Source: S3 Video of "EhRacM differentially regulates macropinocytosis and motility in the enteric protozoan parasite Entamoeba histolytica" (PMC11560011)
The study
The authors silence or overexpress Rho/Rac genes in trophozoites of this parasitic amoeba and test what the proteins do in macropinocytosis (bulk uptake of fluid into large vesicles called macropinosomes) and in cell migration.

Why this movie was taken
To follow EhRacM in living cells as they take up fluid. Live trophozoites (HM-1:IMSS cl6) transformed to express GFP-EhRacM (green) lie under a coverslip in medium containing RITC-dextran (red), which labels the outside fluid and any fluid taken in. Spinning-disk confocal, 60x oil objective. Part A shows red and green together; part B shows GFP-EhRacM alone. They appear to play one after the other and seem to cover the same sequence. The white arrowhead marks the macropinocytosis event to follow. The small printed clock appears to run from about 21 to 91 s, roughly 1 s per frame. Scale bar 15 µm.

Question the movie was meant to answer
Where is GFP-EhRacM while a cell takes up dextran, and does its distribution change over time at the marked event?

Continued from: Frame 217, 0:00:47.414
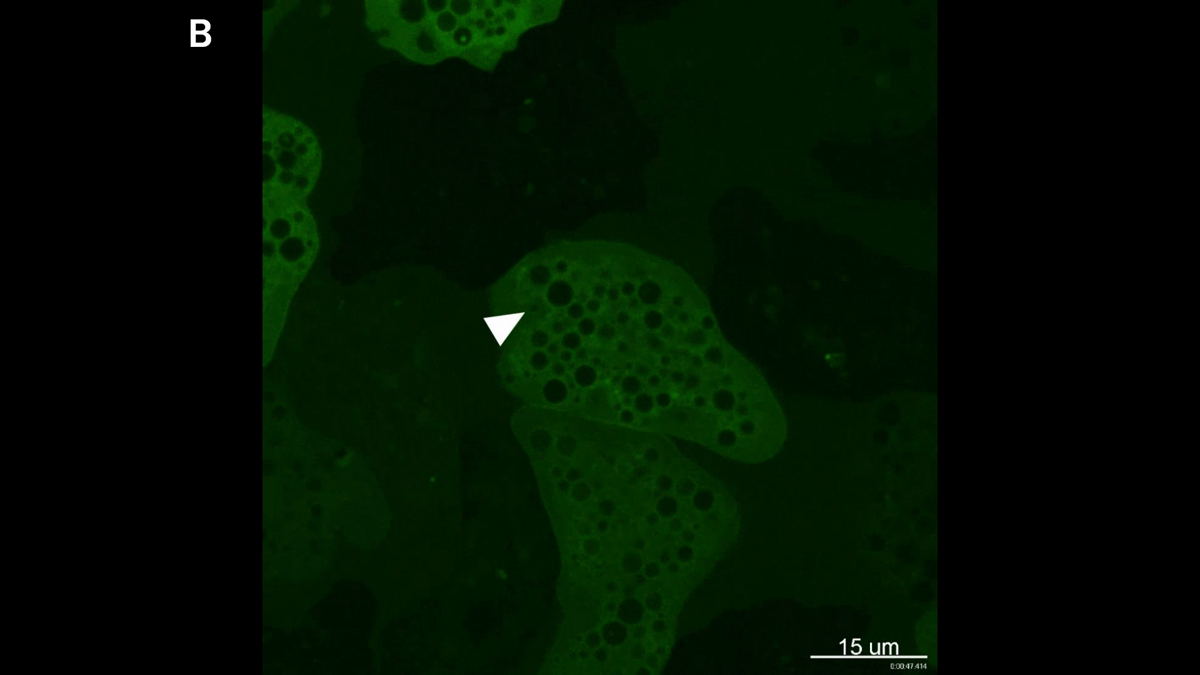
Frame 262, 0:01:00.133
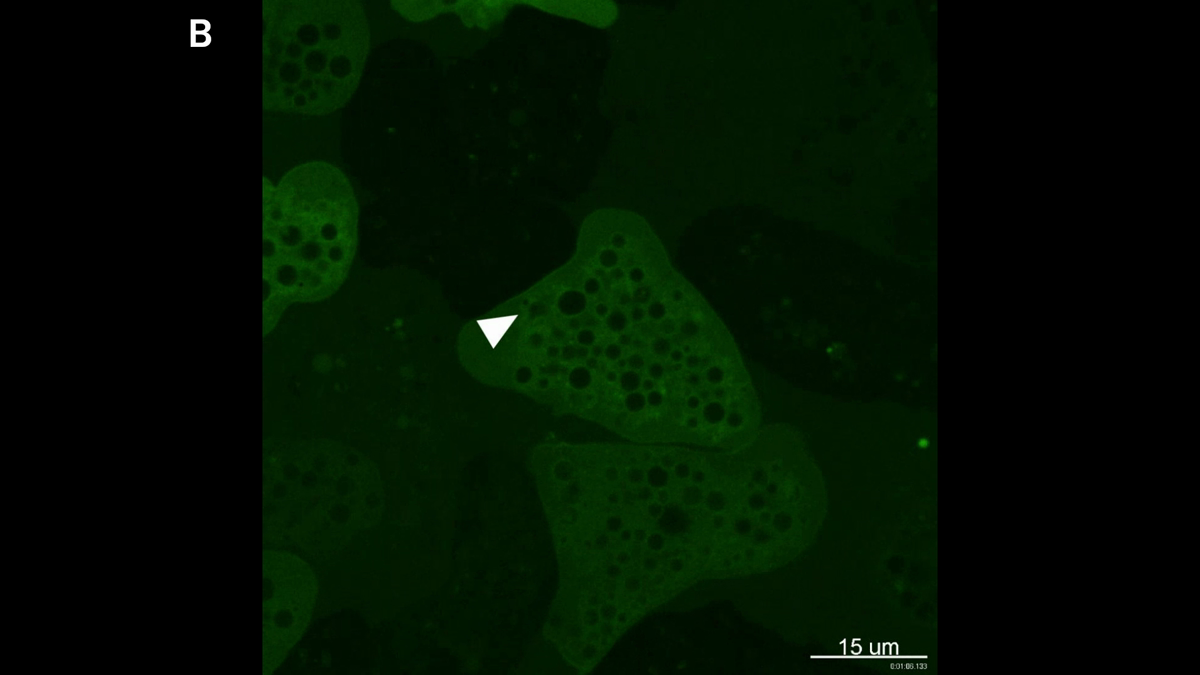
The marked cell sends out two lobes in succession over about 19 s (the printed clock now reads about 66 s), while its macropinosome shows no clear EhRacM recruitment. The compartment beside the arrowhead is a dim patch against the cytosol, with brighter material nearby but no continuous rim. The faint edge suspected near this time with dextran overlaid therefore remains unconfirmed.

The upper lobe appears near 54 s and admits vacuoles by 66 s, while the one beside the macropinosome swells later and is still nearly vacuole-free. The left-hand strong expresser likewise balloons sideways, takes in vacuoles, then bulges again. In these fresh lobes EhRacM looks smoother and dimmer than in the vacuolated interior, with no bright front. Thinner lobes could explain this, or part of EhRacM may be held on internal membranes that enter later.

The lower neighbour fills its leading lobe with vacuoles and narrows its rear. A thin brighter seam at its contact with the marked cell is transient, possibly from overlapping edges.

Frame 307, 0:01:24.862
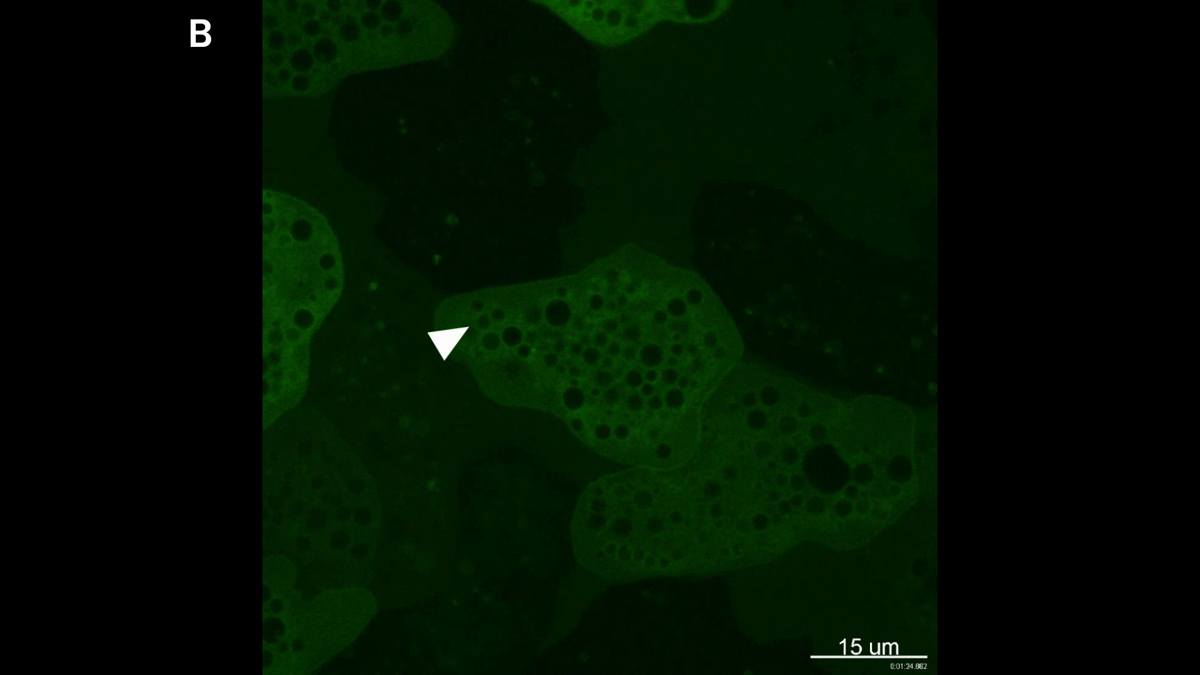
EhRacM builds a weak, thin rim on the marked macropinosome as the cell carries it into the vacuole-poor lobe. From about 69 s on the printed clock, roughly 37 s after closure, the vesicle's edge becomes brighter than the cytosol just outside it, by about 5 to 8% at most times between 76 and 81 s. Dextran-free vacuoles in the same cell show on average no such excess, and with dextran hidden the rim cannot be colour overlap. Before this the edge was no brighter than the cytosol, so recruitment probably begins well after closure. The excess is small, and dimmer cytosol in the lobe may exaggerate it; by 85 s the section is smaller and the rim uncertain. Most EhRacM stays cytosolic. In other work, tagged EhRacM mainly reaches macropinosomes after their F-actin coat has gone (PMC13327543), which fits, but actin is not imaged here.

EhRacM also marks the contact between the marked cell and its lower neighbour, where a thin bright seam lasts from about 75 s to the end, suggesting a small plasma-membrane pool, though overlapping edges remain possible.

The neighbour retracts its rear and sends out successive lobes, each filling with vacuoles. Its large vacuole grows and becomes irregular, perhaps by fusion or focal shift. The marked cell's upper lobe collapses into folds, and fresh cytosol swells below the macropinosome.

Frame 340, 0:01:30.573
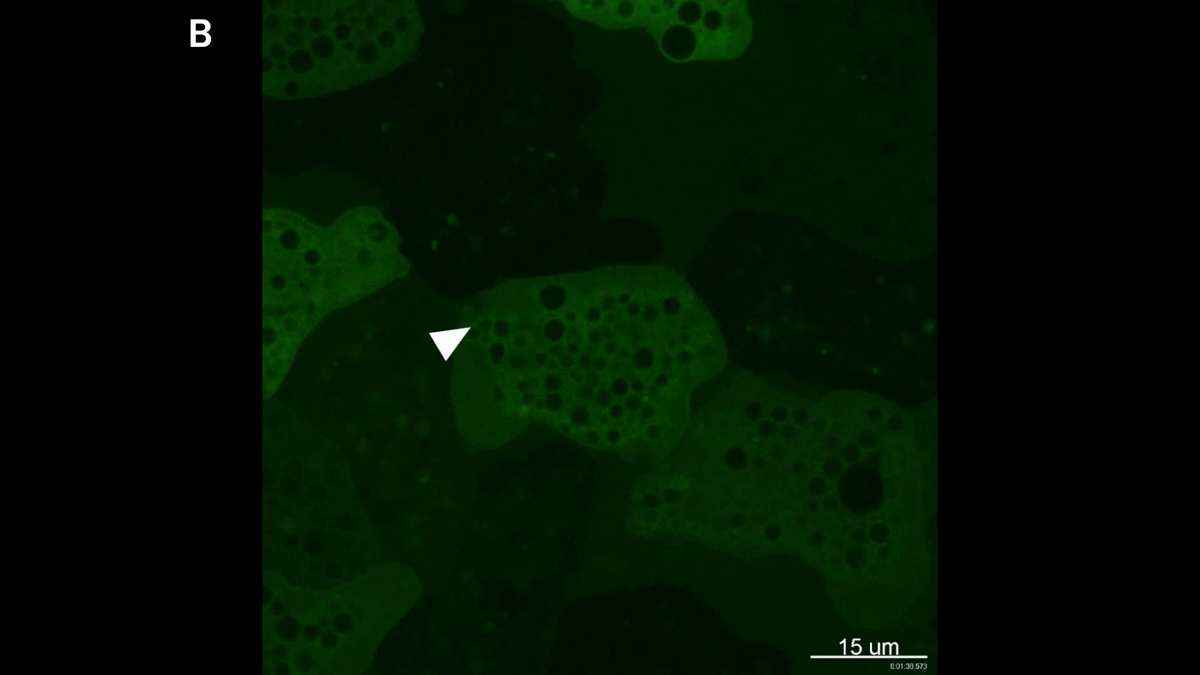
The marked cell redirects its outflow while its macropinosome again shows a thin EhRacM rim. Over about 14 s (the printed clock ends near 99 s), the vesicle is at first small and hard to separate from its neighbours, then returns as a distinct round section at about 94 to 97 s. Its edge is then about 4 to 9% brighter than the cytosol outside it, more than most dextran-free vacuoles nearby. This is about a minute after closure, so the rim persists or returns as the vesicle comes back into the section; its weakening as the section shrank need not mean that EhRacM left. At the end the section narrows again. EhRacM is still mostly cytosolic.

The cell's upper corner thins and retracts as a vacuole-poor lobe swells below the arrowhead, fastest in the last few seconds. EhRacM fills that lobe without a bright front; a small brighter patch at its base could be folded membrane or a local pool.

The seam at the contact persists through most of the interval, then weakens as the lower neighbour's rear withdraws, so it may depend on contact or overlap.

The left-hand and top strong expressers push lobes that vacuoles then enter. A large vacuole in the top cell meets the surface with a thin bright EhRacM edge, supporting some membrane association, though vacuolar and plasma membranes cannot be separated there.

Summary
*Entamoeba histolytica* trophozoites enclose medium in surface cups, seal them into macropinosomes, and crawl by pushing out lobes of cytoplasm. Around 29 s on the printed clock, the marked cell holds a pocket open between two lips. By about 32 s cytoplasm closes over its mouth. The macropinosome then changes shape without visible emptying or clear fusion: triangular near 54 s, round by about 76 s. Its section shrinks by about 87–90 s and widens again at 94–97 s, so focus explains much of that change.

The cell takes in more fluid elsewhere by about 44 s and seals further marginal pockets late in the sequence. Meanwhile it sends out an upper lobe from about 54 s, one beside the macropinosome by about 65 s, and another below it by about 99 s. The upper lobe later retracts into folds. Neighbours also advance by lobes and withdraw their rears. The probable driver is actomyosin pressure, which was not imaged.

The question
The movie answers this, with a small signal. GFP-EhRacM is mainly cytosolic in the marked cell before, during and after uptake. It shows no enrichment on the open cup (29–31 s, both parts), at sealing (31–32 s) or in new lobes. Up to about 65 s the edge of the marked macropinosome is slightly dimmer than the cytosol around it (by about 3–8% at 51–65 s, part B). From about 69 s, some 37 s after closure, a thin rim appears: the edge is about 2–8% brighter than the cytosol until about 81 s, and 4–9% brighter at 94–97 s. Dextran-free vacuoles in the same cell average close to no excess (spread about 3%). EhRacM therefore probably arrives on this macropinosome well after closure. In other work, tagged EhRacM is absent from the forming cup and reaches macropinosomes mainly after the F-actin coat leaves, and the coat stays for about a minute (PMC13327543). This is one event with a weak rim, and dimmer cytosol in the lobe may exaggerate it. The rims seen on dextran vesicles in the top cell with dextran overlaid are absent in part B and were probably colour overlap.

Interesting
1. New lobes fill with cytosol before vacuoles enter (marked cell, 54–66 s). This could reflect blebbing through a temporary cortical sieve. I am confident of the sequence, less so of the mechanism. Imaging F-actin and membrane together, with myosin II inhibition, would test it.

2. EhRacM edges a large vacuole in the top cell at the end, and that vacuole appears dextran-free in part A at about 90 s. EhRacM may therefore associate with compartments other than newly formed macropinosomes. I am moderately sure of the edge, but the plasma membrane lies against it. Z-stacks with compartment markers and a GFP-only control would separate these possibilities.

3. A thin EhRacM seam forms where the marked cell meets its lower neighbour. It is present at 54–59 s, is lost when medium separates the cells at about 66 s, returns from about 75 s, and weakens as the neighbour withdraws. It could mark recruitment at contacts or simply overlapping edges. My confidence in recruitment is low. A membrane dye, cytosolic GFP and contacts between expressing and non-expressing cells would distinguish them.

